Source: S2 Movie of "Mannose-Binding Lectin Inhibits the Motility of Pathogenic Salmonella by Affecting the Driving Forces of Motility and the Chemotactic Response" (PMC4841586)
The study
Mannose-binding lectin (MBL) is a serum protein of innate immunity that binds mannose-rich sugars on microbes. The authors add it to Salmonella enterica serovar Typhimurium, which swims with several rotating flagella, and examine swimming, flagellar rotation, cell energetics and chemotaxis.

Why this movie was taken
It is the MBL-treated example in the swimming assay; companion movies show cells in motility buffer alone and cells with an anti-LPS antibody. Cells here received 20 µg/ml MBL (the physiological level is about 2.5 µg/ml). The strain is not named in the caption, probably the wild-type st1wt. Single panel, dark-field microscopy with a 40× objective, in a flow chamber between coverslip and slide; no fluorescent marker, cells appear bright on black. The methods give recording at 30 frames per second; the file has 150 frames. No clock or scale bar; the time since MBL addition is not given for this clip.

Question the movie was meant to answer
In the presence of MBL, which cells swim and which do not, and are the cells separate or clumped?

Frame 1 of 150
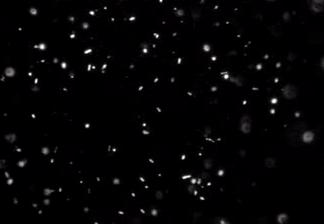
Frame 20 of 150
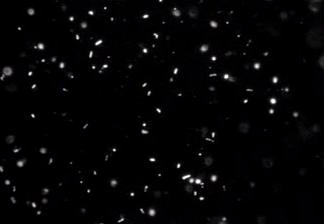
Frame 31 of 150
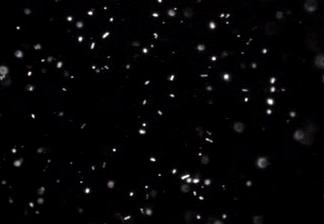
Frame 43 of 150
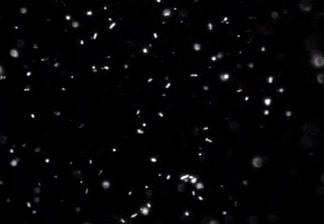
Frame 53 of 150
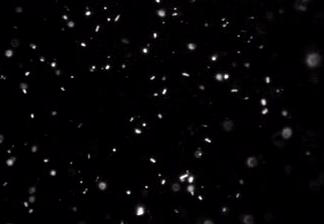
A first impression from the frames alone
One drifting, defocused cell may flash about once per second, with a period that does not shorten as flow increases. Notes 1, 9, 10 and 15 treat these brightenings as separate events. Following the expected drift line, a broad disc is bright around frames 1-5, 22-31, 52-62, 86-95 and 120-124, nearly vanishes between, and a faint soft spot sits near the extrapolated place at frame 150. Spacing is about 25-33 frames (about 1 s at 30 frames per second). If this is one cell, the rhythm holds while drift rises several-fold. A rod passively tumbling in shear should tumble faster as shear rises, so a stable or slightly longer period suggests something else, perhaps slow body precession or weak, poorly bundled motor activity in a cell that does not propel itself. Linking the flashes into one cell is inference.

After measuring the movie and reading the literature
One drifting Salmonella cell flashes about every 1.2 seconds
One out-of-focus Salmonella cell carried by a slow flow flashes six times, with three complete intervals of 1.1 to 1.3 seconds that did not shorten as the flow sped up; its own motors may be turning it, but this could not be tested.

What is untested comes first: nothing here identifies the cause of the flashing. That needs de-energised or flagella-less cells in the same flow, with height and shear measured. The one control available, neighbouring defocused cells, did not help: 30 of 54 fast-drifting disc paths were dark at least 40% of the time and only 7 never went dark. Many of these paths are mistracked, so this neither shows that others flash rhythmically nor that they stay lit.

What is seen is one cell. Viewed in a frame moving with the drift, a blurred cell lights up and goes nearly black six times in 150 frames. Its identity rests on other cells: their displacement, multiplied by 1.60, passes through all six flashes within 0.9 px over 108 px, with a ratio of 1.55-1.68 in every interval. It is carried with the flow and shows no measurable headway of its own.

The clock needs a correction. The file skips about one source frame in six, seen as a doubled step of moving cells every fifth frame. Corrected, the three complete intervals are 1.14, 1.32 and 1.27 s. The end flashes are cut off, the first also by identical frames 1-5.

Does the rhythm ignore flow? Drift rises from 8 to 25 px/s overall but from 14 to 25 across complete intervals, so 'several-fold' relies on a truncated interval. A rod turned by shear at fixed height should flash per distance. The distances are 16, 30 and 31 px (CV 0.32) while the times vary by 0.08. This disfavours simple passive tumbling, but the contrast comes from the slower early part. The two late intervals, at nearly equal speed, fit either model. The disc also shrank from 10 to 6 px, so height may have changed, and late passive half-periods overlap the observed value.

I lean, at about even odds, to slow motor-driven turning of a poorly propelled cell. Flicker without flow exists in the antibody movie, though irregular and faster. The paper shows MBL slowing tethered motors and making wild-type motors reverse (Figs 2, 5), but at several Hz. The rhythm was found in 0 of 2 other movies and in no second cell, so no MBL effect is claimed.

The paper uses the movie for swimming fraction and lack of clumping only. Nearest opened work reads Salmonella body wobble from dark-field flicker (PMC6126814); Jeffery orbits and a shear-independent rate at low shear are also known. What remains new is one well-documented record, of modest interest.

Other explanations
(1) Passive Jeffery tumbling in shear, about 33%. For: the cell moves with the flow; at late speed and 1-2 um height predicted half-periods are 0.7-2.4 s, overlapping the data; the two intervals at nearly equal late speed (1.32, 1.27 s; 30 and 31 px) fit it equally well; many other drifting disc paths also go dark. Against: only the early, slower part contradicts it, i.e. one complete interval (1.14 s, 16 px) plus the truncated first. A Jeffery rod should also flip briefly and dwell along the flow, but here bright phases are the short ones (depends on illumination).
(2) Brownian reorientation or chance regularity, about 10%. For: three intervals only. Against: full on-off contrast and CV 0.08.
(3) Different cells on one line, under 2%. Against: 0.9 px fit to independent drift; 10 of the 11 top path-search candidates viewed were cells crossing the line, 1 was the target.
(4) Video artefact or aliasing of a fast body roll, about 5%. For: interlaced, recompressed video with alternate-frame flicker in other cells; codec may deepen dark phases. Against: quarter duty cycle and near-black troughs are unlikely with field-length exposure (inference; shutter not given).
(5) Swimming in a circle or through focus: sideways deviation is at most about 1 px, so a wide orbit is excluded; small vertical motion is not.

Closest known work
Nearest: PMC6126814 (opened by passages). Salmonella body wobble read from dark-field flicker. Same: brightness flicker reports body rotation. Differs: population averages of bulk swimmers, no MBL, no drifting cell with 1 s flashes.
PMC5082759 (opened by passages): non-motile E. coli in near-wall shear follow Jeffery orbits; shear raises tumbling. Same: turning in flow. Differs: measured shear, 3D holography.
PMC6668461 (opened by passages): E. coli oscillatory rheotaxis, frequency crossing from a constant circling rate to one rising with shear. Same: a shear-independent rate at low shear. Differs: swimmers at a surface.
PMC8291660, PMC3747275 (not opened; abstracts): tumbling and unbundling.
Left as new: only the single 1.2 s record in one MBL-treated cell.

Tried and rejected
Path search for other evenly flashing drifting cells: 33 merged candidates, 11 viewed, 10 crossings and the target; 22 not viewed. Autocorrelation of 82 in-focus tracks: 0 of 35 drifting ones had modulation SD >0.3 with a peak >0.4, but this tracker loses cells that go dark. Neighbouring defocused discs: 63 paths, 35 dark at least 40% of the time, 8 never dark; inconclusive and against my earlier impression that other discs stay lit (replacing the visual reading of). Static scans of S1 and S3: S1 site (87,87) is passing swimmers; S3 sites are irregular flicker with interlace stripes.

